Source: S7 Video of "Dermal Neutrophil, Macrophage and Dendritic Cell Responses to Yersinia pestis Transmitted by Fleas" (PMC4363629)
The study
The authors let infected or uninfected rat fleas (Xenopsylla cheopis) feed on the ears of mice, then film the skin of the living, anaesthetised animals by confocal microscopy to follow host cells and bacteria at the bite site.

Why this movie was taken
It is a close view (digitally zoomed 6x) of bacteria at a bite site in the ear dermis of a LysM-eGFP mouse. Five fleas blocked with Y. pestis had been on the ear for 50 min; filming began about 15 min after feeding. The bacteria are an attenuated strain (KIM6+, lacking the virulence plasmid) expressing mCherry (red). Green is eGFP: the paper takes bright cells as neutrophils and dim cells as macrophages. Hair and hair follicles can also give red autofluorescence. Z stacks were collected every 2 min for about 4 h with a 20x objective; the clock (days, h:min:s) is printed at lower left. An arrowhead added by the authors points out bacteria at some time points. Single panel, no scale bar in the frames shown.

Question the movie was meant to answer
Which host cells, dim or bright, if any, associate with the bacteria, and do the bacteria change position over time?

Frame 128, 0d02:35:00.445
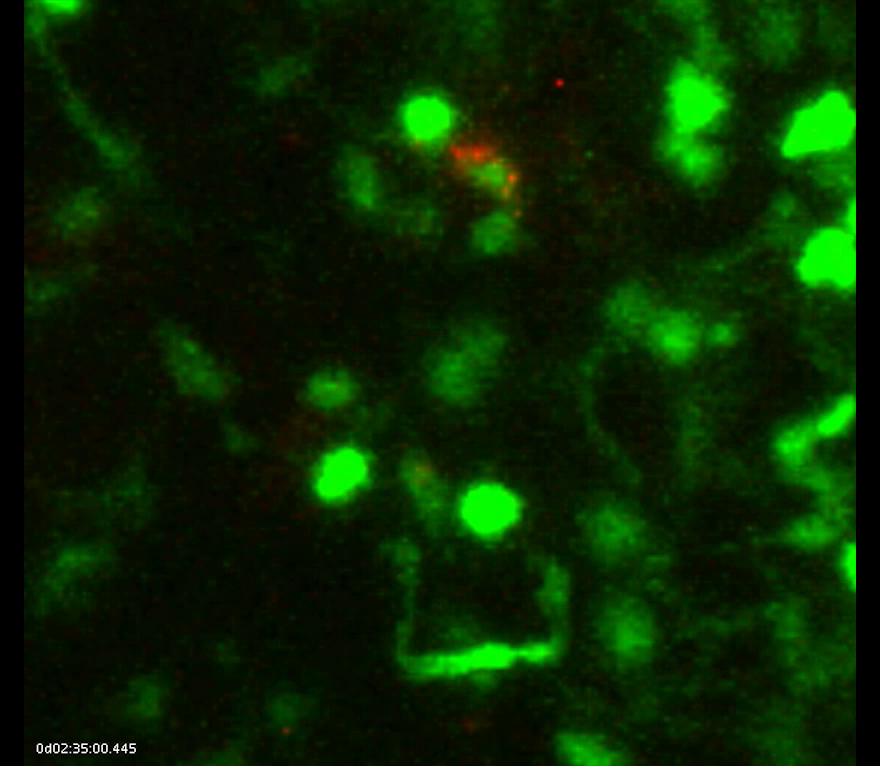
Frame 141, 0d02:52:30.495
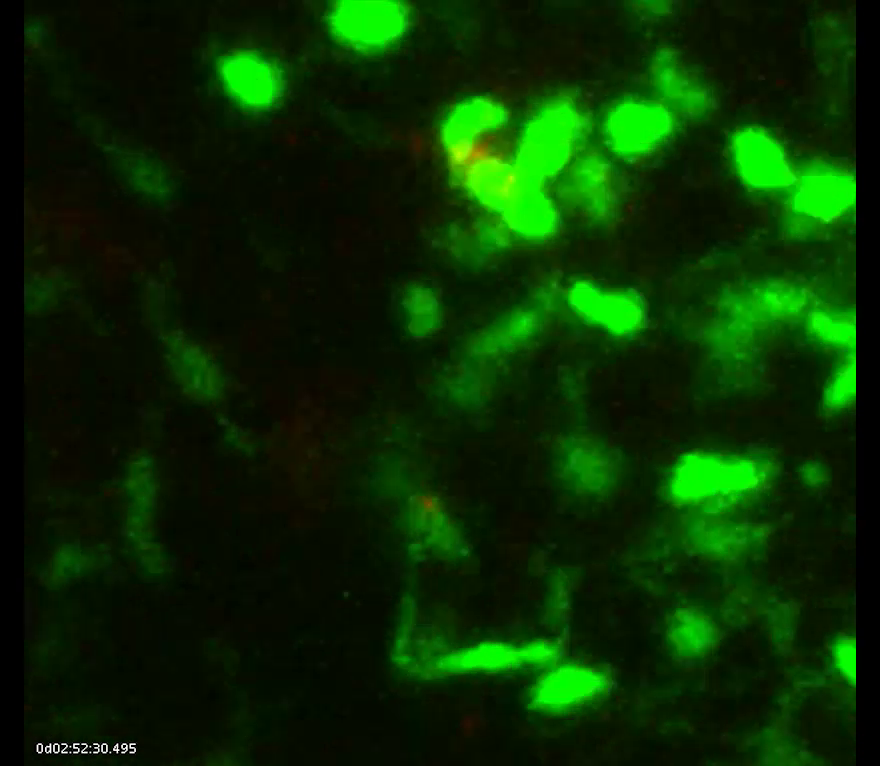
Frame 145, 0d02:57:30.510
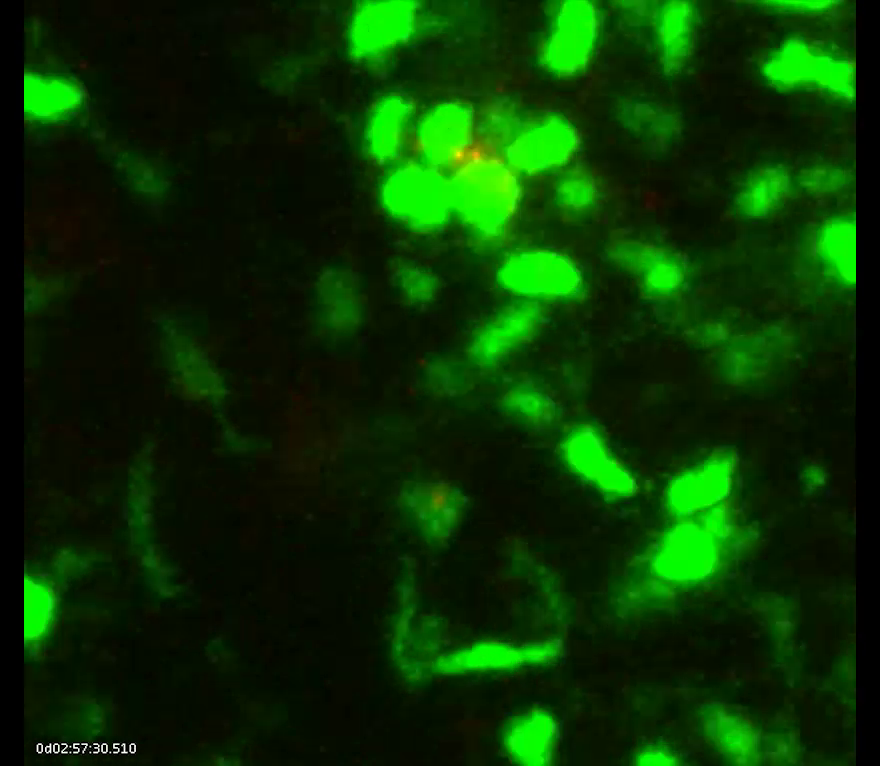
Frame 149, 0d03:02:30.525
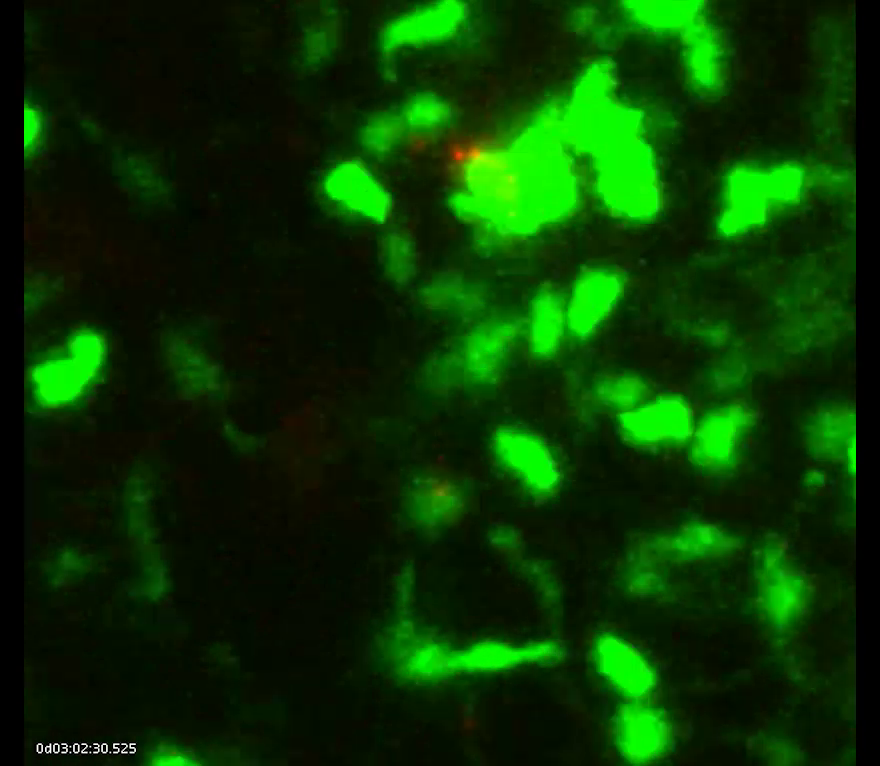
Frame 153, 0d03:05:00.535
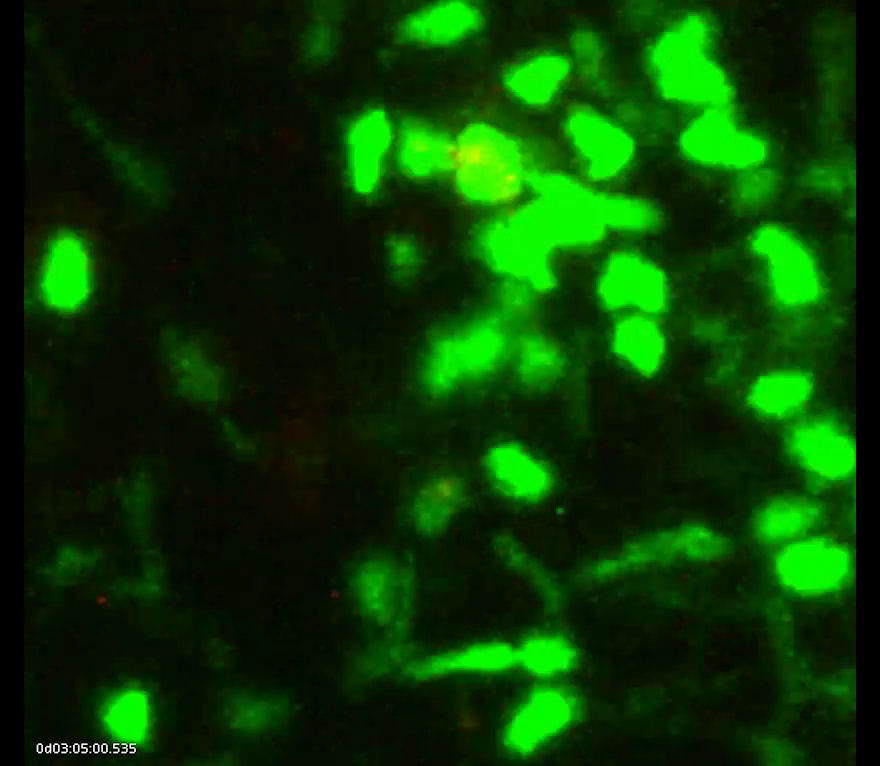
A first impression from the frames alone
A lingering single neutrophil precedes the swarm, from the side opposite the waiting pool. Seen: for over two hours most bright cells collect on one side of the field and leave the deposit alone. A single bright cell then approaches the far flank of the deposit (2:20-2:25), sits against or over the foci at 2:32-2:42 and is still beside them at 2:47. Within about 10 min several bright cells cover the bacteria, including a large clump on the pool side by 2:55. Known: swarms elsewhere can be relayed by LTB4 from pioneer cells. Inference: contact or death of the first visitor may have released a relay signal that crossed the deposit, since the pool had been near the bacteria without responding. This is one event, and the repeat visits may not be the same cell.

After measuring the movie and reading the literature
Lone neutrophil visits bacteria before others pile on
In one filmed flea bite, a single white blood cell came and went beside the plague bacteria for about 25 minutes before many others crowded in, but whether that visitor called the others was not tested.

Whether the first visitor triggers the swarm is untested: that needs 3D tracks, a death dye, a signal reporter or removal of the cell. My one available test, whether pool cells turned inward after contact, failed to detect even the convergence visible by eye.

What is seen is one event. For more than two and a half hours neutrophils gather to the right of a small bacterial deposit held by dim cells, their nearest edge 20-42 µm away at 65 of 65 time points. At 2:20 a bright cell enters from the top. It overlaps the bacteria at 2:22:30, steps off to 21 µm, returns at 2:32:30 and stays within 11 µm until 2:42:30. It is followed at 12 of 12 time points and is probably one cell, since no other came nearer than 30 µm up to 2:37:30.

The swarm builds fast. Bright area within 21 µm of the deposit doubles from 2:45 to 2:47:30, doubles again by 2:50, and is eightfold by 3:00. The observation is real.

The relay reading is possible but not favoured. A dimmer, perhaps deeper, cell reached the pool-side flank at 2:40-2:45, and of two bright cells that can be linked closing in, one came from the south-west and one from the pool. The visitor moved off to 15-17 µm just before the clump, still bright. Neutrophils also spread through the left and lower field at 2:35-2:42:30, but this was brief, and the far right showed no rise, so evidence for a general influx is weak.

Other bites suggest a visit is not sufficient. None of the four movies opened shows a lone visitor followed by a swarm. In S4 a bright cell touches the bacteria in 5 of 5 frames viewed over the first hour, with no dense clump by 3 h, but few bacteria were there. In S5 cells visit from about 1:20 and mingle with bacteria from 2:02, but the clump starts near 3:07 and builds more slowly. In S3 a compact swarm forms without bacteria.

The source paper scores total recruitment and uses S7 for macrophages; Fig 5 stops at 2 h. Figs 1-3, 6 and 7 were not opened. The nearest opened paper describes zebrafish pioneers, not apoptotic before swarming; relay is review material, and swarming at insect bites is published. What is left is one example in a new setting.

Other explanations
1. Pioneer relay from the visitor (about 30%). For: visitor first, then convergence from several sides within minutes; the far-field evidence for a general influx is weak. Against: contact was not sufficient in S4 or S5, and linked right-side cells show no significant approach after contact (-0.54 +/- 0.39 µm/min, n=27, first visit; 0.61 +/- 0.70, n=18, second), though that test lacks power. Death of the visitor in particular is unsupported: it stays bright.
2. Another trigger: the dimmer or deeper cell on the pool-side flank at 2:40-2:45, or an event out of plane (about 12%). For: flank green rises about sixfold 5-10 min before the clump. Against: identity and depth unresolved.
3. Loss of macrophage shielding (about 6%). For: mean green of the upper dim cell falls slowly, 84-88 (f61-65) to 59-67 (f119-129), though slow red loss over the same period suggests bleaching may contribute. Against: the lower dim cell is flat, mean 63-76, f61-f135.
4. Artefact (about 2%): duplicated frames and red fading exist but do not make cells. Projection can make cells at different depths look in contact, so "contact" is seen in 2D only.

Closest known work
Nearest opened: PMC8298094, zebrafish wounds: one pioneer neutrophil stops, rounds up and becomes the swarm centre after scouting averaging 88 min, not apoptotic beforehand. Same: one early cell, then a swarm, no death seen. Differs: our visitor keeps shifting, sits on a flank and moves off before clumping; mouse skin, bacteria, flea bite. Left as new: only the setting, and a single example (1 of 1).
PMC9038224 (opened), review: pioneers detect lesions first, LTB4 relays to distant cells, macrophages can cloak lesions. The proposed mechanism is already there.
PMC7372224 (opened), zebrafish: pioneer clusters touching necrotic tissue raise calcium alarm signals cooperatively; closer to a threshold than to a single trigger.
PMC7660907 (opened): directed swarming at sand fly bites in mouse ear, attributed to presumed vascular damage, with parasites elsewhere showing little neutrophil contact. Closest setting; no single first visitor in the passages read.
PMC3879961: attempted from memory as Lämmermann 2013, not available; known here only as cited by the review.
PMC11524448 (abstract only): Y. pestis Yops limit LTB4, and the T3SS is the main stimulus for it; the movie's strain lacks the virulence plasmid (background), which by established knowledge carries the T3SS, so an LTB4 relay by that route would not be expected.

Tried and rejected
Radial speed of linked right-side cells toward the deposit (µm/min): early 0.06 +/- 0.14; before visit -0.28 +/- 0.15; first visit -0.54 +/- 0.39; second visit 0.61 +/- 0.70; convergence -0.49 +/- 0.70 (n=17); swarm -0.32 +/- 0.35; late 0.19 +/- 0.19. It missed the convergence visible by eye, so it supports neither side.
General influx as a clear driver: reduced, because the far right and object count show no clear rise.
Matching S7 inside S5: best correlation 0.53 at inconsistent positions; S5 has no matching clump at 2:57, so treated as a different field. A first broader matching run returned nothing.
Macrophage death as trigger: no drop in the lower dim cell; slow fade in the upper one.
Visitor death: not seen, but no death dye was shown during the series.
Frames 118-141 as a true 2 min series: rejected; frames are paired and the clock steps by 2.5 min.

